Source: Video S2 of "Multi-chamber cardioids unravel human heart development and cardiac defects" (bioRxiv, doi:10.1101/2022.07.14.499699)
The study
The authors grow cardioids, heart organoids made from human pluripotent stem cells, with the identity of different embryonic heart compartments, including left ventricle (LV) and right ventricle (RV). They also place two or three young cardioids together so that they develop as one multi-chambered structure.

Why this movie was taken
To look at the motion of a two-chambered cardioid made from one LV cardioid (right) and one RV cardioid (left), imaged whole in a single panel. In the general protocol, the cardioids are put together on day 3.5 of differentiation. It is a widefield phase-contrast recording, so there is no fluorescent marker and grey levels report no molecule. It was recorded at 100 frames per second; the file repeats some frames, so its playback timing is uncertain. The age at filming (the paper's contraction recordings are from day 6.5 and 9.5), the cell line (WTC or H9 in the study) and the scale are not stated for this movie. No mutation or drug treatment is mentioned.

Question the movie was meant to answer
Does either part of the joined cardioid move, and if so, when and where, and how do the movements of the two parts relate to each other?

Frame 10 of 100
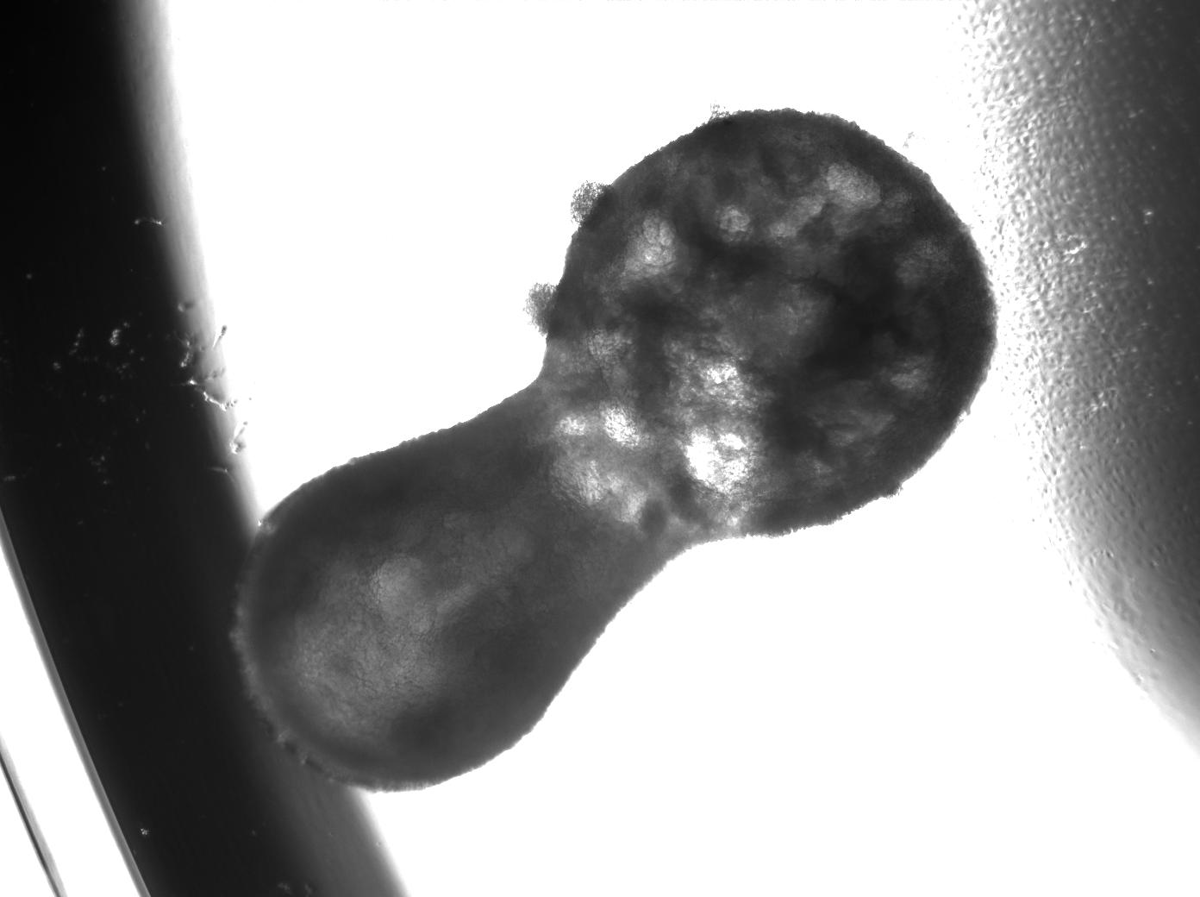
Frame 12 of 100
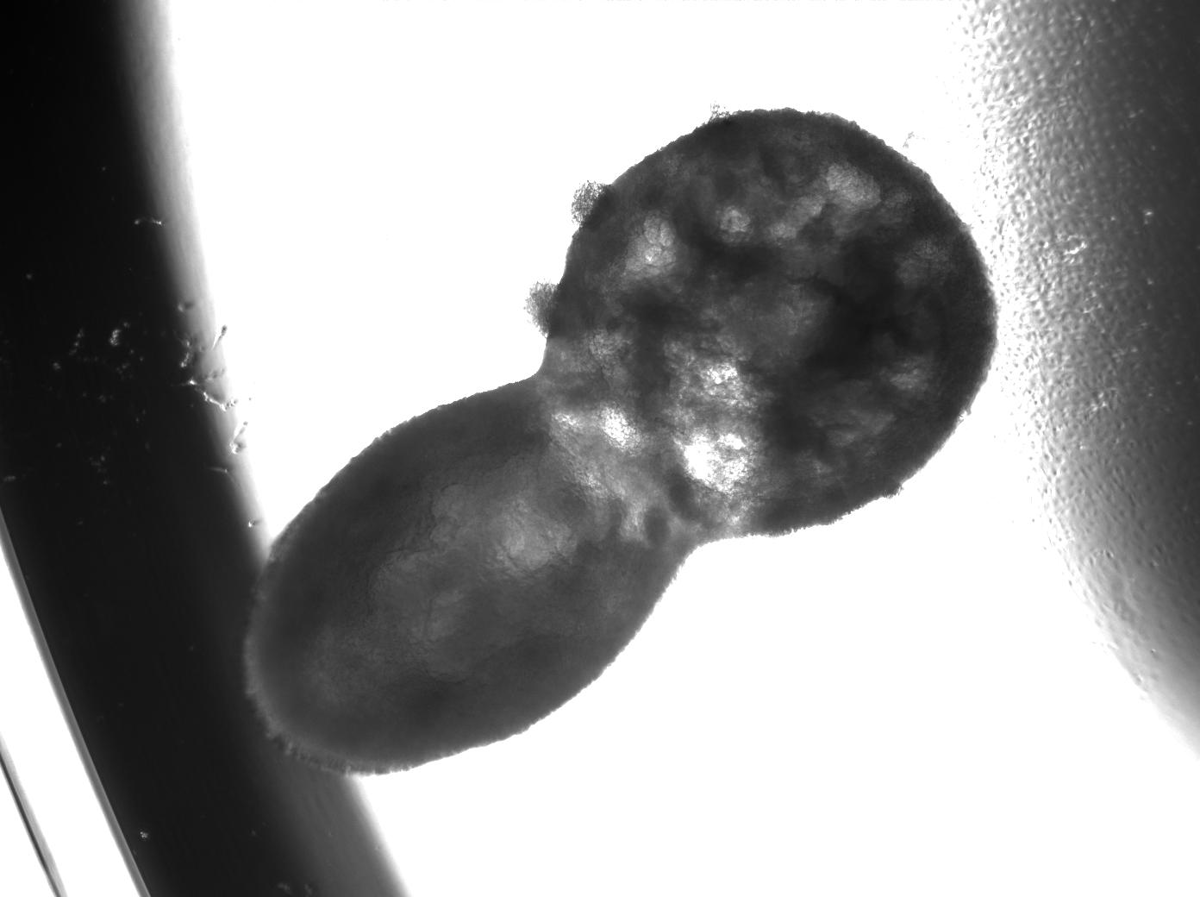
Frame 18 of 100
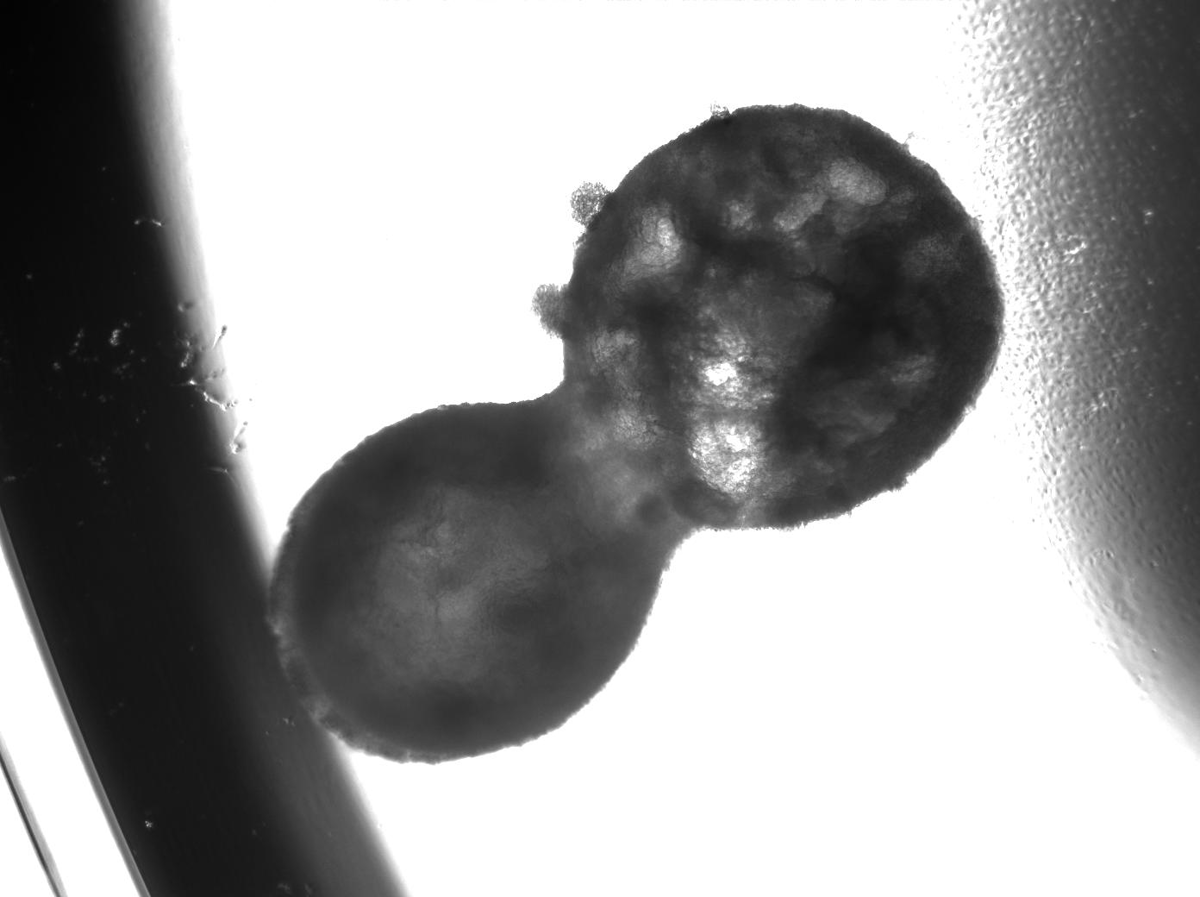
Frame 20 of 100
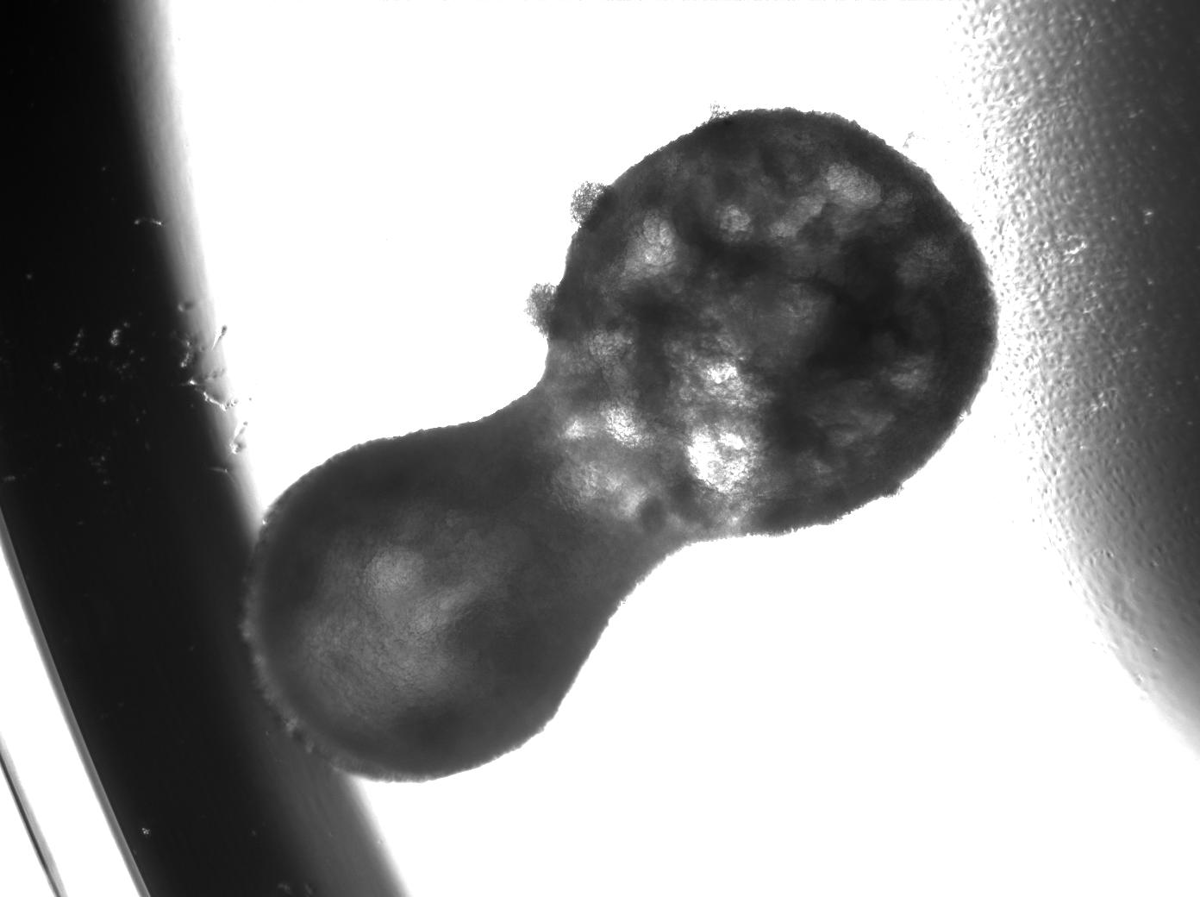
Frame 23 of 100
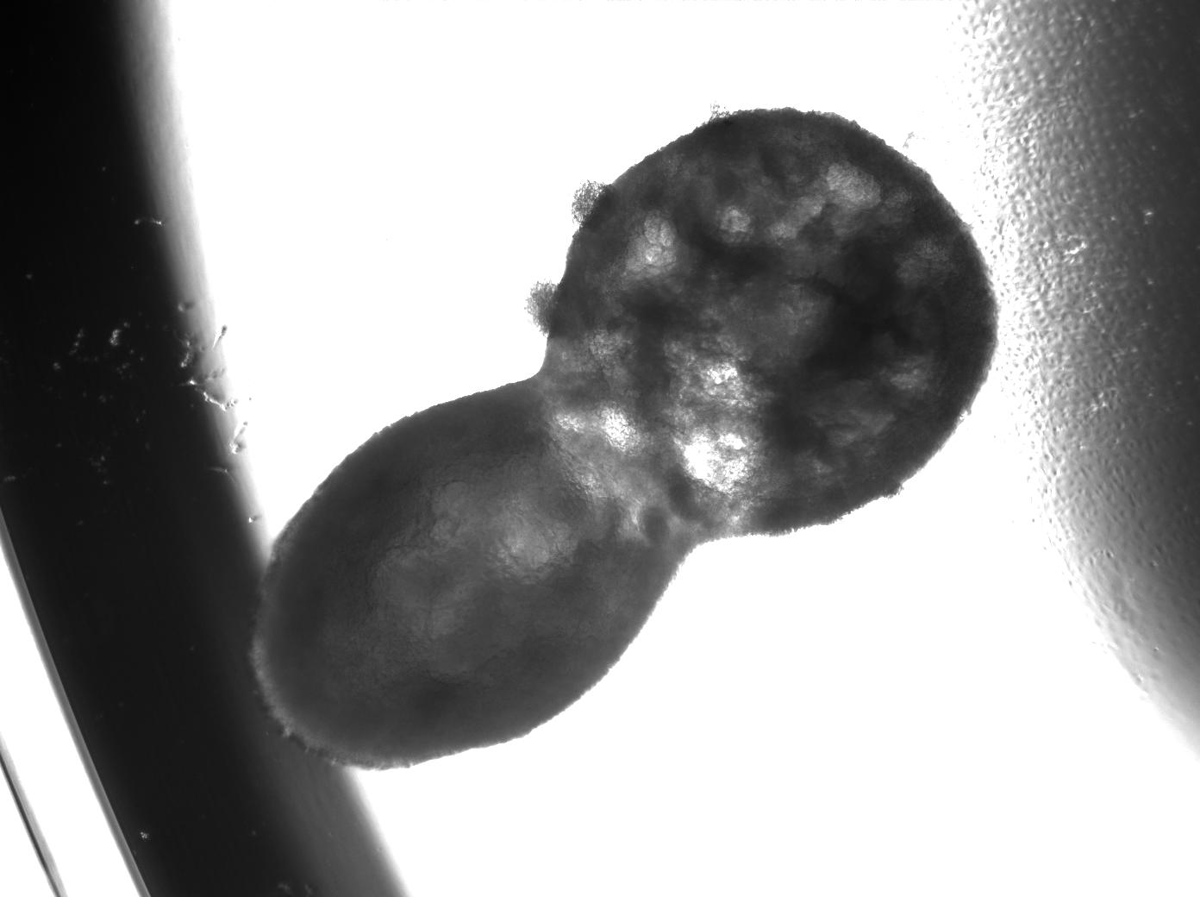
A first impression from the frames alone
A small flank-to-flank LV contraction precedes every RV beat while the RV is quiet. Frames: the LV draws in along one flank and then the other by about 1% of its diameter while the RV outline is nearly still, and only then do the junction and RV follow. This suggests that the small LV movement is active rather than pulled by the RV, and that the leading site lies toward the first-moving flank. The background does not predict a direction of travel inside the LV. A flat projection can hide a different three-dimensional path, and the movement is small.

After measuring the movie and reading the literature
Left heart organoid shifts flank to flank first
In one fused pair of lab-grown heart organoids, in 10 of 10 beats a small movement passes from one flank of the left-ventricle part to the other before the large squeeze of the right-ventricle part, but the right part is already being shifted bodily, and only the second half of the small movement looks like a real contraction.

The movie shows one LV cardioid joined to one RV cardioid, beating every 10.335 frames. The period is not a whole number of frames, so folding the beats samples the cycle about three times more finely. The background is stable to 0.22 px.

Two parts of the finding fail. First, the RV is not quiet. From the sampled phase at which the LV flank begins to move, RV features shift by up to 13 px, far more than most of the LV. The RV outline at phase 4 fits a distal shift of about 12 px with a small rotation and little strain; its largest shape change comes two to four frames later. 'Not yet squeezing strongly' is fair; 'nearly still' is not, and early RV deformation cannot be excluded because interior marks do not move as one body. Second, the opening LV movement is not shown to be contraction. As the lower flank moves in, the upper moves out almost equally, leaving translation with a 0.3 px residual. The passive recoil late in each beat leaves the same residual and an equally still interior. This is close to the first reader's own refutation test.

The order itself is real. In 10 of 10 beats the lower flank reaches its most inward point one frame (once two) before the upper flank, in a shared search window; movements are 1.3-2.1 and 1.6-3.6 px against rest noise of about 0.2 px. The upper neck pinches next, in 10 of 10, and the lower neck last, in 9 of 9 recorded beats, with looser criteria.

In the second stage the visible LV radius falls by 0.7-1% and the interior texture shifts 1-3 px in folded data, while the RV is displaced away. That favours active LV shortening (about 75%). Against it, a single affine fit to interior texture gives apparent expansion slightly later, dense-flow bands show no clean order, and a single projection cannot exclude tilt. Direction of contraction (about 55%) and a lower-flank origin (about 35%) are inferences. Calcium, voltage, pacing and cutting tests are not available.

The paper already states that the LV paces the RV in this movie, plots LV origin for most day 6.5 pairs, and maps a one-sided wave over an isolated LV cardioid. Lateral calcium spread is known in the mouse crescent. Video S3 spreads lengthwise, with no LV flank difference. What remains is a mechanical route in one specimen, notably the upper neck pinching before the lower. The finding is mainly an expected consequence of LV pacing.

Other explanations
1. First stage is whole-body shift or tilt and only the second stage is contraction (about 40%). For: translation fit, residual 0.3 px as in passive recoil, still interior. Against: bottom-row texture moves about 0.7-0.9 px while the centre is still, so not uniform; recoil shows the same, so this is weak.
2. RV or junction moves first and pulls the LV (about 20%). For: RV up to 13 px and neck 2-6 px against 1-2 px for most of the LV, with onsets not separable, and possible early RV deformation. Against: RV moves away with little outline strain at phase 3-4; the LV outline shifts up-left and then shrinks instead of stretching toward the RV; the largest RV shape change is 2-4 frames later.
3. Out-of-plane rotation or a start on the hidden face, seen in projection as flank-to-flank (about 30%, overlaps with 1). Not excluded by a single view.
4. Camera or stage artefact (<2%): background shift at most 0.22 px.

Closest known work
Nearest: source preprint 10.1101/2022.07.14.499699 (opened): same LV-first pacing and one-sided LV calcium wave; what is left as new is only the mechanical route in this one pair. PMC5059139, Tyser 2016 (opened, passages): in mouse, beating starts in lateral foci and calcium runs laterally across the cardiac crescent; an embryo, not a fused pair. PMC11035500 (opened, passages): highlight of the Cell 2023 version; coordinated contraction and calcium propagation, no flank or neck route in the passages read. PMC10799933, Burattini 2024 (opened, passages): motion-tracking software on cardioids; no fused LV-RV or propagation route in the passages read. PMC5805275, MUSCLEMOTION (abstract opening only). The Cell 2023 article itself was not available in the search.

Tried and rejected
Dense-flow area strain in LV bands: alternating artefacts, rest noise up to 0.45%; not used. Its band minima did not show a clean lower-to-upper order (half-time onsets 6.15, 6.20, 4.10, 4.50, 9.50, 9.05, 4.95 from bottom to top), so it does not support the wave. Dense flow in the RV: disagreed with block, template and outline tracking; not used. Single robust affine fit to LV blocks: drops up to about half of the blocks at the key phases, and gives mostly positive strain (+1 to +2%) at phases 5.7-7, opposite to the outline shrinkage; the interior and the outline therefore do not give one consistent strain. Literal looping of the movie: static-area differences do not fall at lag 31; beats treated as separate. Frames to milliseconds: not possible; 10.3 frames per beat at 100 fps would be near 580 bpm, so the file must be thinned or retimed. RV tug: less likely, not excluded.

